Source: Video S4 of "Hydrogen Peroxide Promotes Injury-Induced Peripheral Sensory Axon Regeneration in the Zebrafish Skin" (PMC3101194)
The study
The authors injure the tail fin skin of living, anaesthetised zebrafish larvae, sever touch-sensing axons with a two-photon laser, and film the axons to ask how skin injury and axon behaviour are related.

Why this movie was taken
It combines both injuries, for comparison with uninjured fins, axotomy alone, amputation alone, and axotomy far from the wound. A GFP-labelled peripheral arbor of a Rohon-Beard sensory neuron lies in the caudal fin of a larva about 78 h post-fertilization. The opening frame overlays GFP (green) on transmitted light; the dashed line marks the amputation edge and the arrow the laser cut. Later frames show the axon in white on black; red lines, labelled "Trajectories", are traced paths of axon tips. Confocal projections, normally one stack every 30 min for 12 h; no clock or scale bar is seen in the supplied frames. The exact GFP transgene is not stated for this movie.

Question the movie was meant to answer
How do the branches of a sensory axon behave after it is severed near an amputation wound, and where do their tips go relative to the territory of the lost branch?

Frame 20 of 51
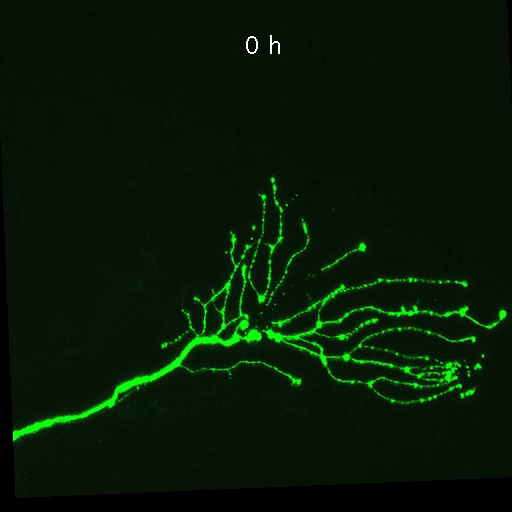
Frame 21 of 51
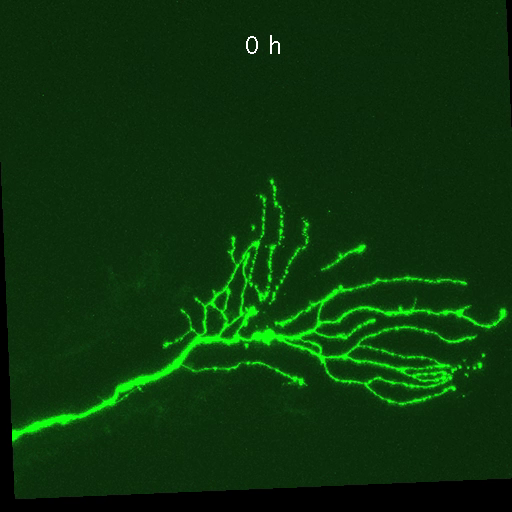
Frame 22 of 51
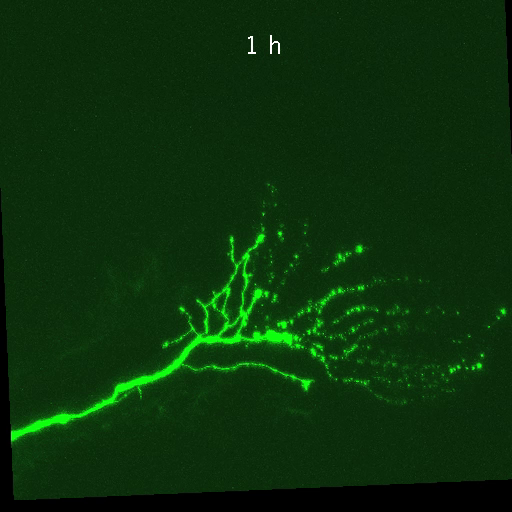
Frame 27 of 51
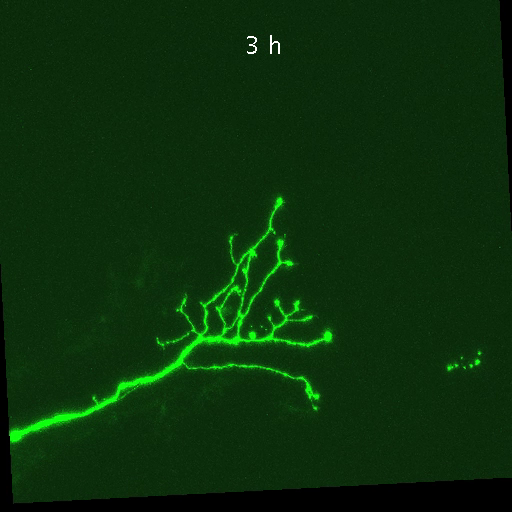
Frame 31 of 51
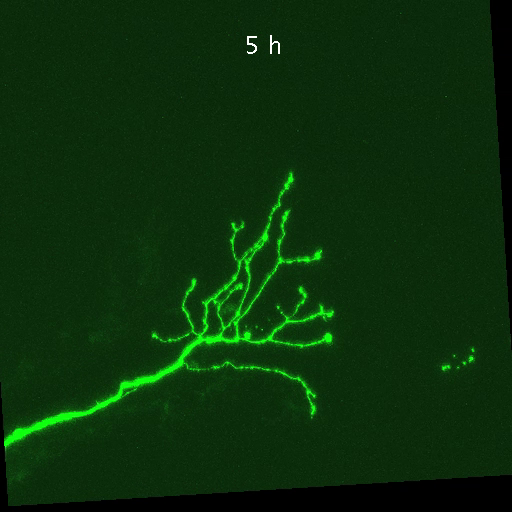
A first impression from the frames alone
Regrowing branch stops at about the same reach toward the wound as the lost endings. Seen: the tallest branch advances until about frame 31, when its tip lies about as far from the trunk bend as the severed wound-facing tips did at frame 20. It then makes no lasting gain for the rest of the movie, while other tips keep growing. Inference: regrowth may be limited by a tissue boundary near the wound, by a local stop cue, or by refilling of the vacated zone, and not simply by exhaustion. The amputation edge is drawn only at the start and the wound may have contracted, so the branch may have run out of skin.

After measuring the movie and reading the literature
Regrowing skin nerve branch stalls near wound edge
In one zebrafish larva, the longest regrowing touch-nerve branch advanced toward the cut fin edge for about five hours, briefly passed where the lost endings had been, then stalled near the edge and slipped back, while the nerve as a whole kept growing; why it stalled is untested.

What is missing comes first: the wound edge is not labelled, depth is projected away, and only one neuron in one larva shows this. The cause of the stall is therefore untested.

The stall itself is seen. The tallest tip closed on the wound at 6.7 px per frame until frame 31, about 5 h, held through frame 36, then slipped back by about 10 px with one partial re-advance. A branch fork below it moved only a few pixels, so registration drift does not explain this.

The match with lost endings is looser than claimed. The three lost wound-facing tips lay 175, 156 and 157 px from the trunk bend. The regrowing tip peaked near 188, passing all three, and matched one of three only after slipping back.

The claim that other tips keep growing also needs narrowing. On linear fits three of the five other tracked tips approached the wound after frame 31, but B changed little after frame 36, E stopped gaining by frame 41, and D and F turned back. Only C advanced steadily to the end. Arbor length still rose, so the neuron was not exhausted.

The dashed line misleads, because it was drawn on an overlay whose GFP is offset by about 24 px and 2.5 degrees and was not moved. Faint background gives an independent but weak edge, 5-16 px beyond the line on one side of the tip and 16-30 px on the other; a no-fin control gave no comparable step. The stalled tip was thus roughly 6-20 µm from the visible edge.

I favour arrival in the skin beside the wound, at about 45%. Against it, only one of six tips came that close, the others stopped or slowed at differing distances, and contact was not seen. The main rival is a fading wound signal: the paper reports that cutting at 6 h after amputation gives no boost, near the time of this stall. C's steady advance argues against a complete fade.

No repeat was measured in the five other movies opened. The amputation-only movie looks similar by eye, but its automated front and edge both failed.

The source shows this larva in Fig 3B and Fig S2, with trajectories and reinnervation, but I found no plateau or tip-to-edge measurement. Earlier work describes regenerating skin axons stalling at former territory; what is left here is one measured case near a wound, and a mostly expected one.

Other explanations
1. Waning wound signal: about 27%. FOR: the paper finds axotomy at 6 h after amputation no longer raises activity, the stall comes at about 5 h, and tips D and F stopped at about 5-7 h at other distances, with B slowing too. AGAINST: C kept its rate to the end, E advanced to f41, and arbor length kept rising.
2. Refilling of the vacated zone or memory of former reach: about 8%. FOR: final radius equals the tallest lost tip. AGAINST: A first overshot 3 of 3 lost wound-facing tips, and much of the distal territory is still empty at the end.
3. Crowding or repulsion between sister branches: about 8%. FOR: D and E lie close to A late. AGAINST: A stalled ahead of them in visibly empty space, though unlabelled neighbours cannot be excluded.
4. Ordinary growth and retraction of one tip: about 7%. Retraction continues in such axons (Fig 3F).
5. Tip leaving the imaged depth, or drift: about 5%. AGAINST: tip stays bright and changes shape, fork stable; depth not excluded.

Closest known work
PMC3101194 (source, opened): same larva; amputation lets cut axons enter denervated skin near the wound. It does not analyse where or when single tips stop.
PMC2805760 (opened, matching passages): nearest known behaviour. Trigeminal axons cut at 78 hpf stall, skirt or turn at former territory. Same: stalling of regenerating cutaneous axons. Differs: no skin wound, and stalling at the border of, or on avoiding, the former territory, whereas here the tip reached and briefly passed the former far reach.
PMC11361710 (opened, matching passages): tail-fin transection in larvae, axon density 89.5% of uninjured at 24 h, epithelial contraction at the wound edge. No single-tip tracking to the edge in the passages read.
PMC12606303 and PMC3527495: seen only as search openings.
Left as new: a single measured approach, overshoot, stall and slip-back near a fin wound edge.

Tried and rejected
Dashed line as true edge in GFP frames: not moved with the GFP. Sigmoid edge fits: several diverged and some had errors of 7-15 px or more; replaced by step fits with bootstrap and a no-fin control. Automated S3 front: unreliable, front jumps as the component breaks. S3 edge from background: not detected, so the edge method worked only in the main movie. Distal debris as a skin landmark: it moves about 40 px toward the trunk, so distal tissue movement is not fully corrected. Same reach as a rule: rejected, 1 of 3 lost tips matched. Claim that the other tips simply keep growing: narrowed, since only C advanced steadily to the end.

